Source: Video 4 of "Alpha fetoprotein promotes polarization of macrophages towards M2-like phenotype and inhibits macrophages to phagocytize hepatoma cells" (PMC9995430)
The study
The authors test whether AFP, a protein made by many liver cancers, affects the state of human macrophages and their ability to engulf particles and liver cancer cells. They use THP-1 cells and monocytes from healthy donors.

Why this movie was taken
It is one of a pair comparing co-cultures without and with tumour-derived AFP (tAFP, purified from a patient's blood, 20 µg/mL). Going by file order this is the tAFP-treated one, but no label in the frames confirms it. Donor monocytes were turned into M1-like macrophages with PMA, then LPS plus IFN-γ, and mixed with HLE cells, a human liver cancer line that does not express AFP. Red: HLE cells; grey (bright field): macrophages. Single panel from a live-cell imaging analyser. The caption says one image every 30 min for 24 h; the file has 39 frames, so the exact span is unsure and no clock is printed. Scale bar 100 µm.

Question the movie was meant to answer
Do the macrophages engulf the cancer cells in the presence of tAFP, and how do the two cell types behave together over time?

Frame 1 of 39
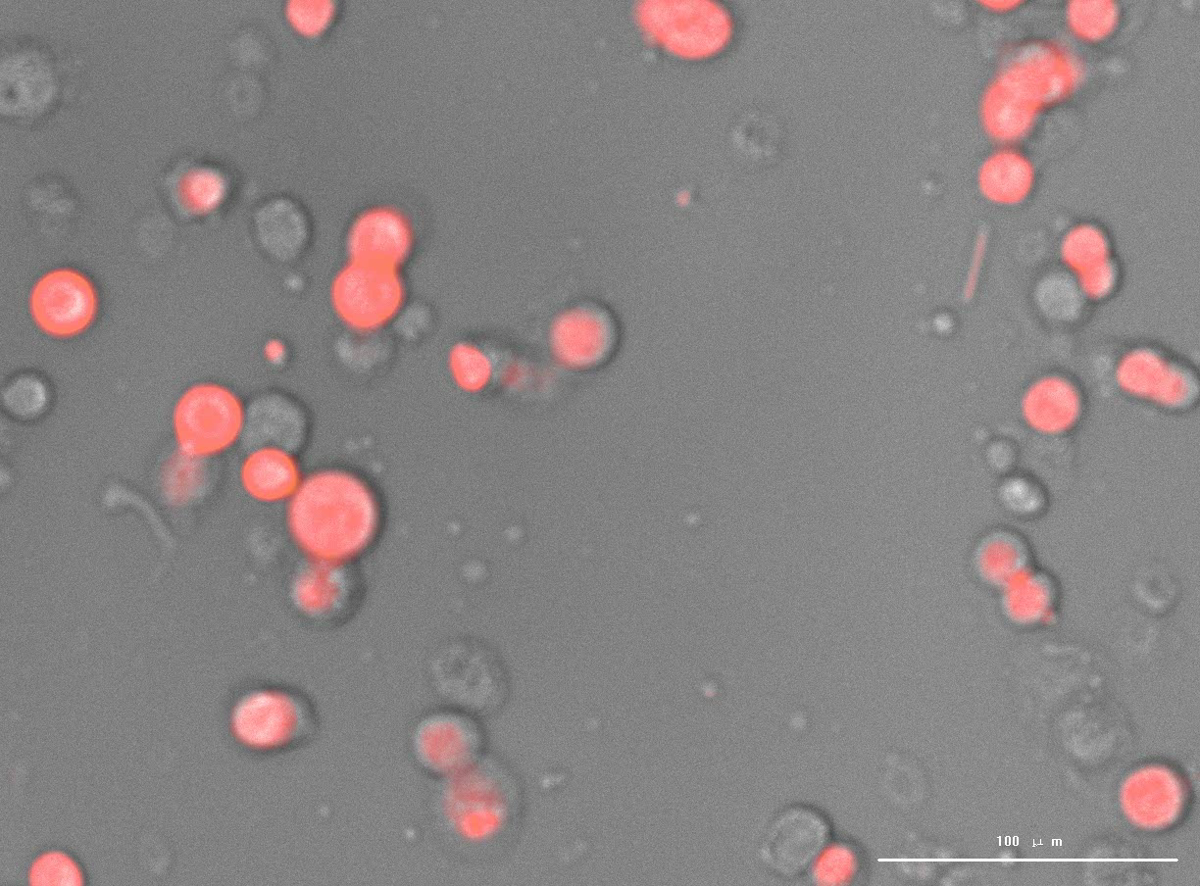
The culture pits human M1-like macrophages, made from donor monocytes, against labelled HLE liver cancer cells. A macrophage feeds by binding a target and reading the balance of "eat-me" cues, such as exposed phosphatidylserine or calreticulin, against "don't-eat-me" cues, such as CD47. It then pushes an actin-driven cup around the target and digests it in an acidifying phagosome. Because HLE cells make no AFP, any AFP effect should come from the added protein, and this is probably the tAFP-treated well. The test is whether macrophages still capture, enclose and break down the cancer cells.

The mixture looks recently plated: most HLE cells are round, smooth and brightly labelled, about 15–32 µm across, without the spread shape of a firmly attached epithelial line. Unlabelled, granular macrophages are also mostly rounded, and several already touch HLE cells, so contact has begun. Some pale cells hold label inside a wider unlabelled rim. The clearest, at the lower centre, carries a compact labelled body about 10 µm across inside a broad cell some 30 µm wide. These could be early engulfment or nibbled tumour fragments, but overlapping cells or dying, leaky HLE cells would look similar in this flat view. Small labelled particles suggest some tumour debris is already available. Only later frames can show whether these contacts become uptake.

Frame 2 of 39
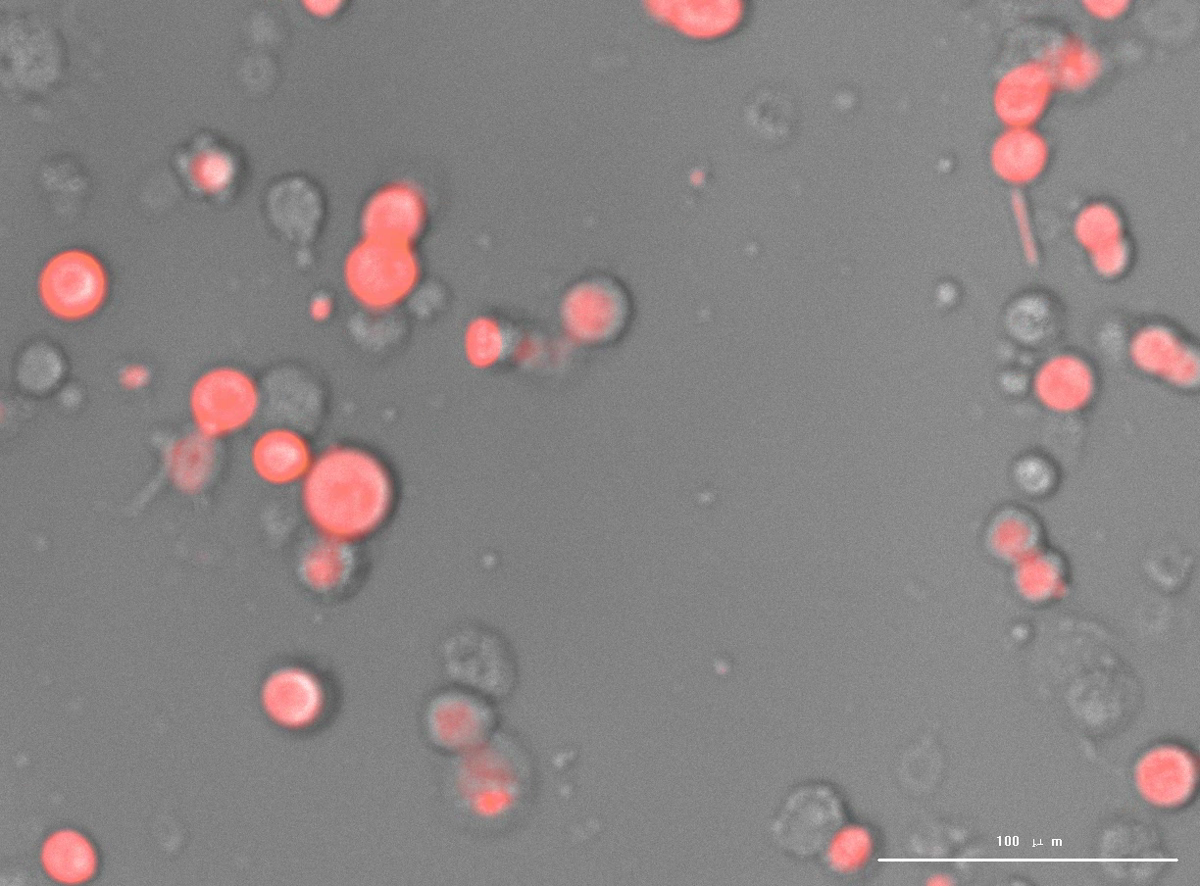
Macrophages and HLE cells are still testing contacts, with no completed engulfment in this interval. Allowing for a shared drift of the whole field, most pairs keep their arrangement, and the largest HLE cell stays smooth and bright beside its patchily labelled partner. Such contacts can persist without a phagocytic cup closing around the target.

The pale-rimmed, partly labelled cells at upper left, near the centre and at the lower centre each lose a fifth to a third of their label, while the smooth bright HLE cells keep theirs. Bleaching should not spare the bright cells, so leakage from damaged HLE cells or digestion of earlier cargo is more likely, though a focus change during the drift could contribute.

Some contacts are reversible. On the right, an unlabelled granular cell, probably a macrophage, seems to have left the HLE doublet it touched and now lies about 20 µm away, nearer another HLE cell. At lower left, the HLE cell that had an off-centre unlabelled rim is now round with almost none, so that rim was probably a neighbour, overlap or bleb rather than a phagosome. At upper left, the rim around the compact labelled body has become lobed, as a ruffling macrophage or a blebbing, dying HLE cell would be.

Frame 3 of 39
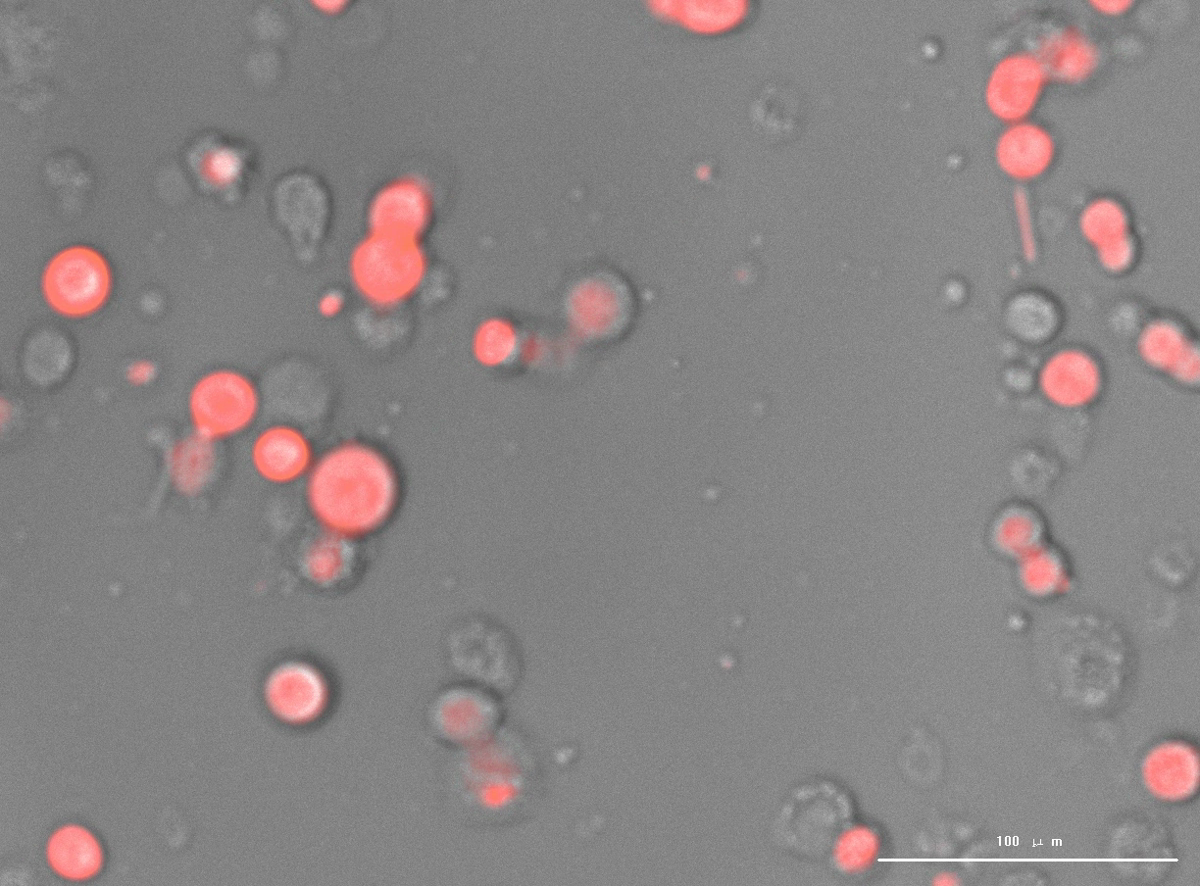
The macrophages are the active partners in this interval. They are remodelling their cortex and adhesion while the HLE cells stay round, and no capture is completed. The unlabelled granular cell above the left cluster has drawn its small knob into a tapered tail and is now teardrop-shaped. This probably reflects actomyosin-driven polarisation, although it has not yet moved toward a target. Beside the cluster, the pale cell touching two HLE cells looks broader and flatter, as if spreading on the substrate, though a slight focus change could add to this. At lower right, a large macrophage's granular body now sits near the centre of its flattened margin, so its cytoplasm has been redistributed.

None of these shape changes forms a cup around an HLE cell, and the smooth, bright targets keep their outlines and label. The pale-rimmed cells do not: the compact body at upper left, the right-hand cell of the central group and the lower-centre pair are down to about half of their starting label. Losing it gradually and in step, in places far apart, suggests a shared cause such as dye leaking from damaged HLE cells, more than several independent phagosomes digesting at one pace. The lobed rim at upper left still does not separate engulfment from blebbing.

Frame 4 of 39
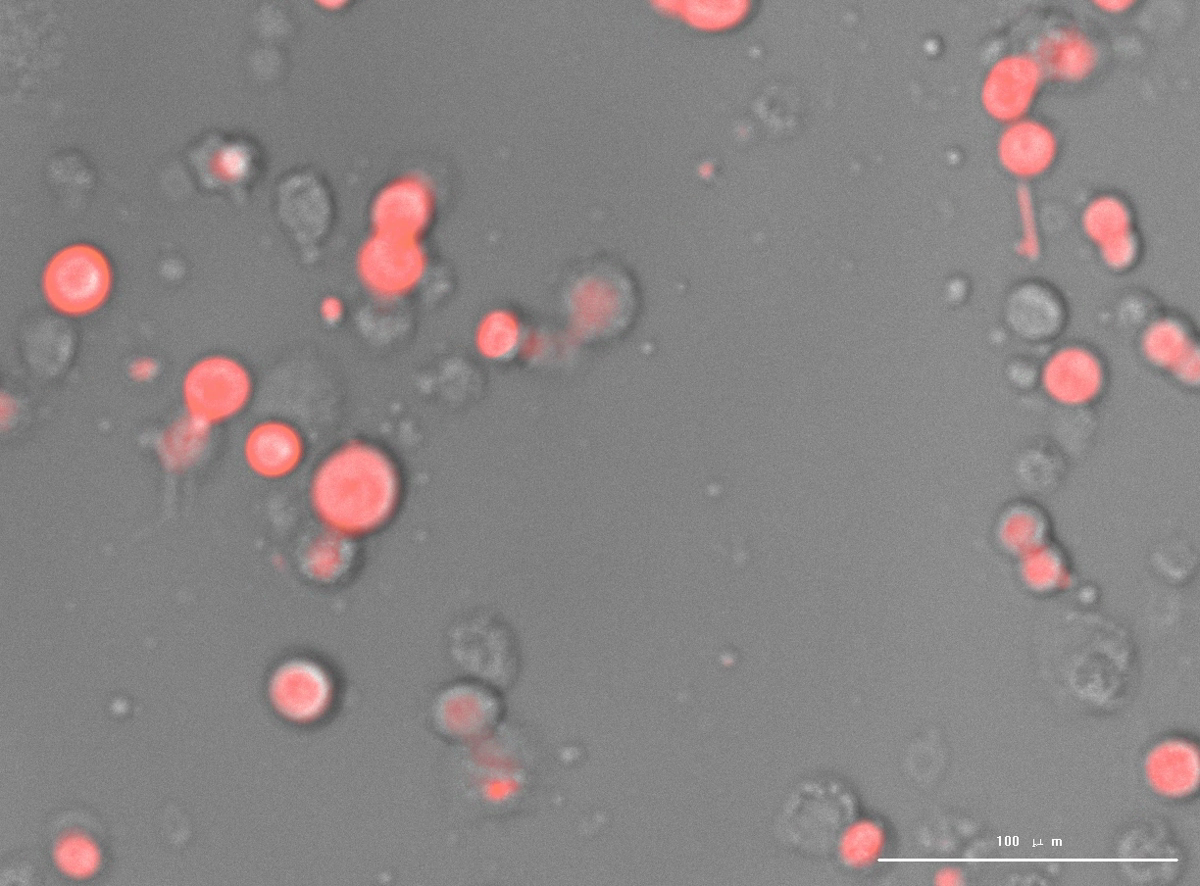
Macrophage-like cells keep spreading and shifting their contacts, but no HLE cell is enclosed. In the left cluster, the pale cell is flatter and wider, so the spreading suspected earlier has continued. The two smaller HLE cells beside it have moved a few micrometres, and one now has a gap from the largest HLE cell. The patchily labelled partner moves with its HLE neighbour and stays joined at a narrow neck. The unlabelled strand against it lay free beside it in the first frame, so it is probably a loose fibre or shed process touching the cell, not a retraction fibre. A push from the spreading cell could explain the shift, as could crawling.

An unlabelled granular cell has appeared in the gap to the right of the cluster, by migration or by settling from above. The teardrop cell has barely moved, so its polarity has not yet become migration. At upper left, the rim around the compact label has become angular, which modestly favours an active macrophage holding tumour material over a blebbing HLE cell, though capture itself was not seen. Its label keeps falling, as it does in the pale-rimmed cells at the centre and lower centre, all now near 40% of their start. Near the centre the fading cell is also widening, which would fit a spreading macrophage or a swelling, leaky HLE cell.

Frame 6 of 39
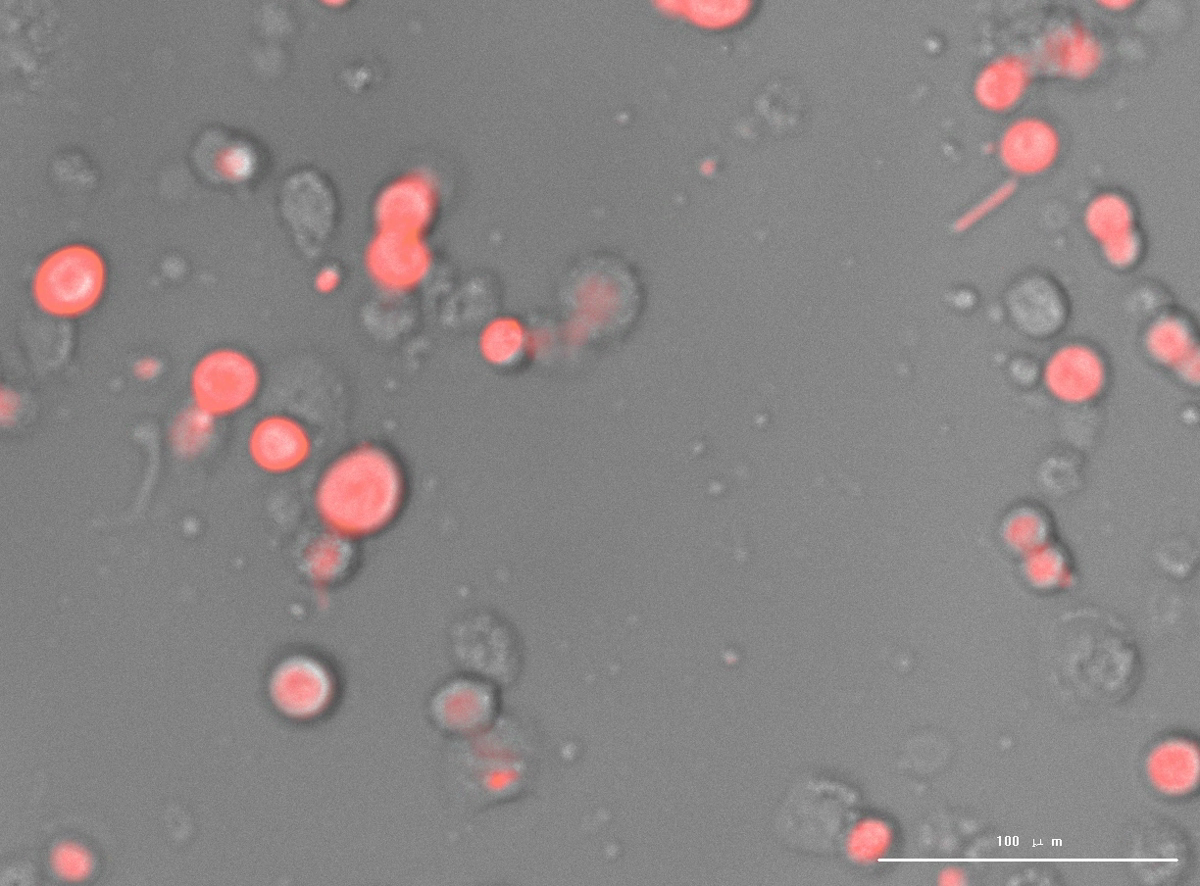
Macrophages are now relocating toward tumour cells, but none has enclosed one. The granular cell right of the cluster moved about 25 µm within one frame interval, then stayed between the HLE doublet and a smaller HLE cell, beside another granular cell. That speed suits crawling, and the stop suggests new adhesion. Passive drift is less likely, because its neighbours barely moved, though a loosely settled cell could still have been carried.

In the left cluster, the patchily labelled cell drew in beneath its HLE neighbour. The unlabelled strand is left lying free to one side, as expected for a loose fibre the cell had only touched.

At upper right, a granular cell beside the patchy label has spread, while the adjoining HLE cell has become rounder and narrower at the contact. This could be detachment, shrinkage or nibbling (trogocytosis), though no transfer is visible. At upper left, the rim has smoothed around an off-centre body that has lost about three quarters of its starting label. The pale-rimmed cells at the centre and lower centre have lost a similar share, while smooth bright HLE cells hold theirs. Slow digestion of cargo or leakage from damaged HLE cells could do this, and the shared pace still leans toward leakage.

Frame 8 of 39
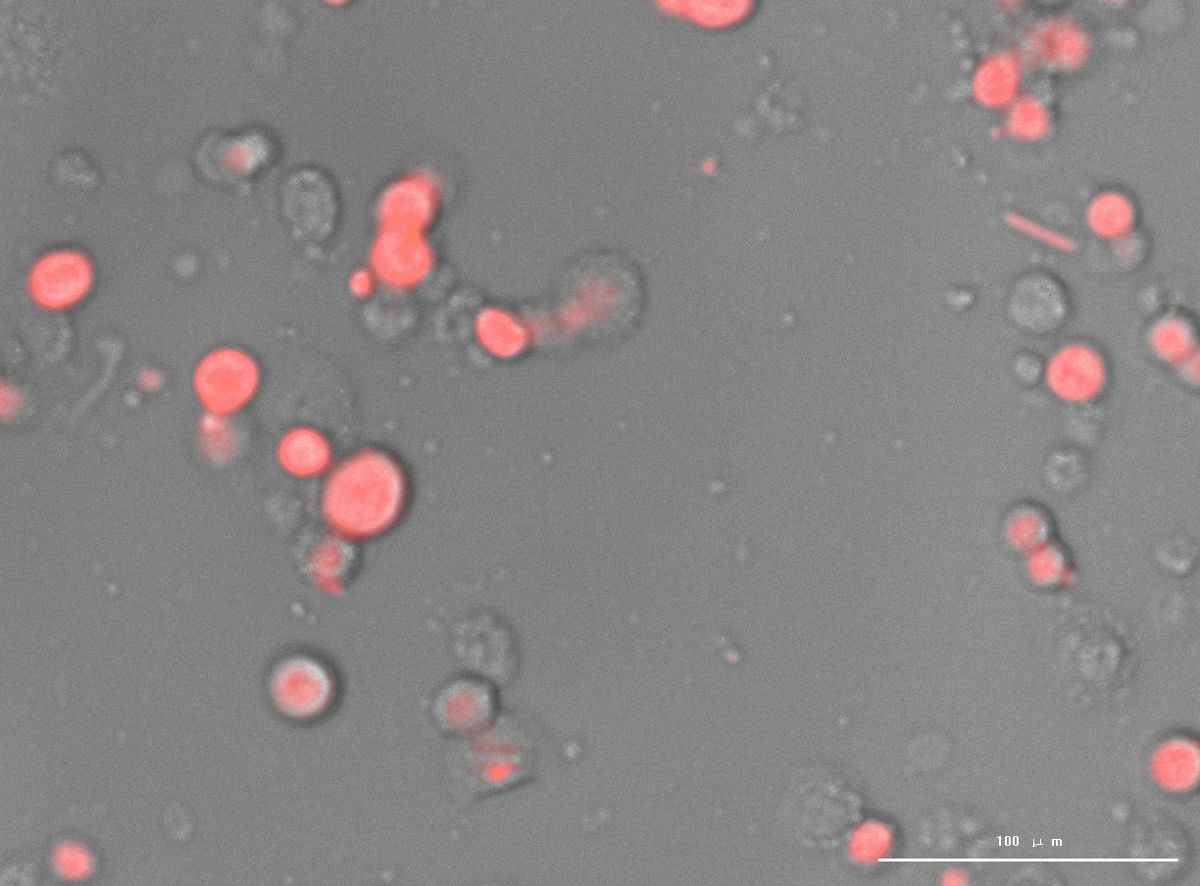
Whole, smooth tumour cells now begin to show damage, adding to the earlier fading of pale-rimmed cells, though no HLE cell is seen being enclosed. In the right-hand doublet, the smaller body keeps its label to frame 7 and is a pale, granular remnant one frame later, while its partner stays bright. Membrane rupture would release a soluble label this fast. Uptake followed by degradation is less likely, since no macrophage encloses it.

Several HLE cells also shrink abruptly. At far left, an isolated one narrows from about 24 to 22 µm and turns from round to oval between frames 6 and 7. At upper right, one shrinks with a small labelled particle at its edge, becomes irregular and joins the granular cluster. Apoptotic volume loss fits both; a macrophage may also be pulling or nibbling at the second.

Near the centre, an HLE cell becomes oval between a granular cell and the large pale cell. Patchy label still bridges it to the pale cell, which suggests mechanical pulling, though not proven transfer.

At upper left, the compact body's label dims further inside an elongating rim; digestion or leakage could explain this. The teardrop cell has rounded and largely lost its tail, so its polarity was transient.

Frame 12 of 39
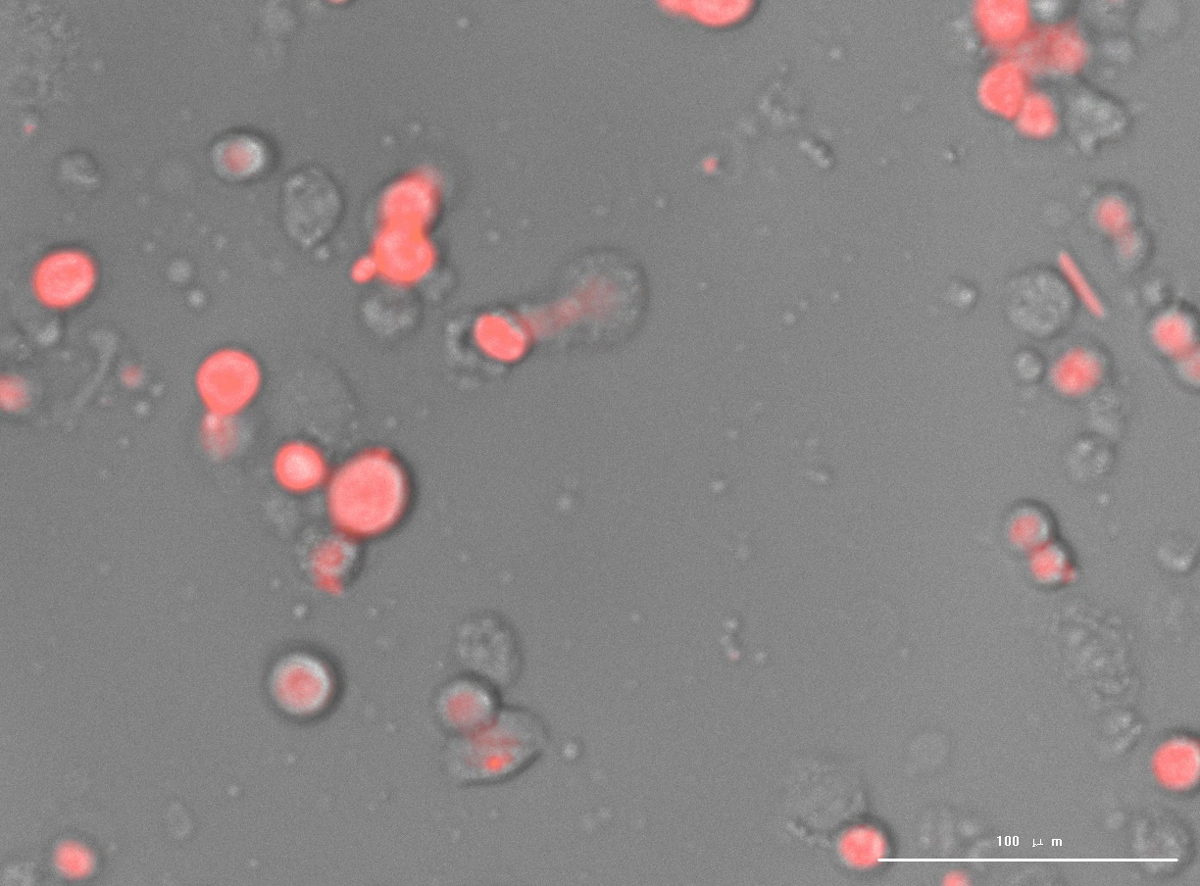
Two HLE cells on the right abruptly lose membrane integrity, probably lytic death, while nearby macrophages stay active. The lower one keeps a smooth, full label through frame 9, then has only a dimmer, irregular core in a pale body by frame 10. The upper one follows between frames 11 and 12. Loss within one interval fits escape of soluble label better than slow phagosomal digestion. Neither cell is visibly enclosed first, so macrophage-derived toxic factors or spontaneous death of poorly attached cells are both possible.

These deaths weaken my earlier leaning toward engulfment at upper left: a labelled core inside a pale rim can also be a permeabilised HLE cell.

The best capture candidate is near the centre, where a granular cell now curves around one side of the oval HLE cell, like a partial phagocytic cup. The target remains bright, so uptake is unproven. Between the two dying cells, a macrophage contracts, then spreads again beside a labelled rod, probably debris, without ingesting it.

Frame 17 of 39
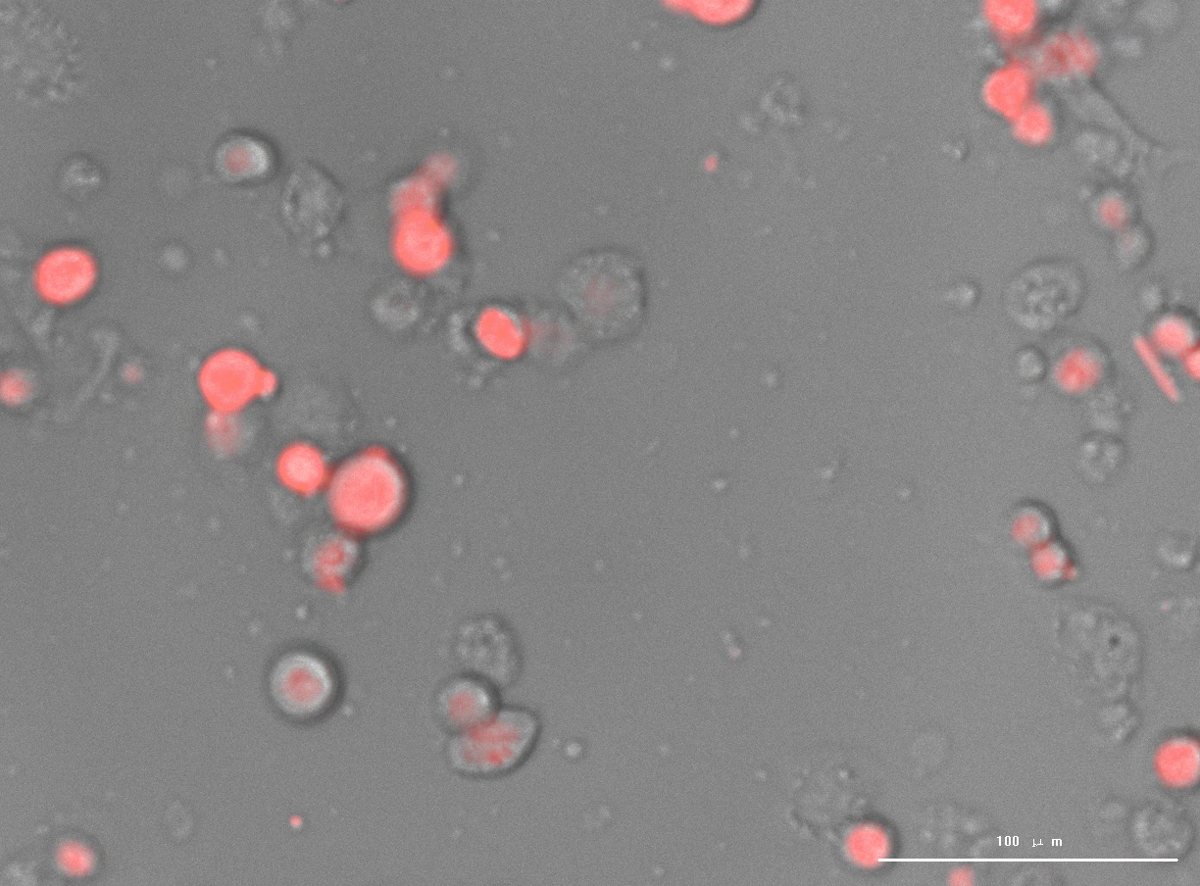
Tumour material is being lost mainly by cell breakage, while macrophages stay motile but complete no visible engulfment. The upper cell of the HLE doublet keeps its label until frame 16, then is pale one frame later while its partner stays bright. This again fits abrupt membrane rupture. A floating labelled particle that had been stuck to this doublet leaves by frame 14, and by frame 15 a similar one sits on the HLE cell in the left cluster, so that bud is probably adhered debris.

Near the centre, the bridge between the oval HLE cell and the large pale cell parts between frames 13 and 14. The middle cell draws back against the HLE cell with its label, and the large cell loses most of its own. Pulling between them has therefore ended, without a visible capture. At the lower centre, the pale cell draws in its broad thin margin, becoming a compact half-disc, while its labelled body breaks into streaks. A contracting macrophage dispersing cargo would fit, as would a collapsing HLE cell.

At upper right, a macrophage elongates from the HLE cluster, shortens partly, then extends a thin, branched process. Its tip reaches the dead HLE pair, where a labelled spur appears in frames 15–16, but no piece is seen carried away.

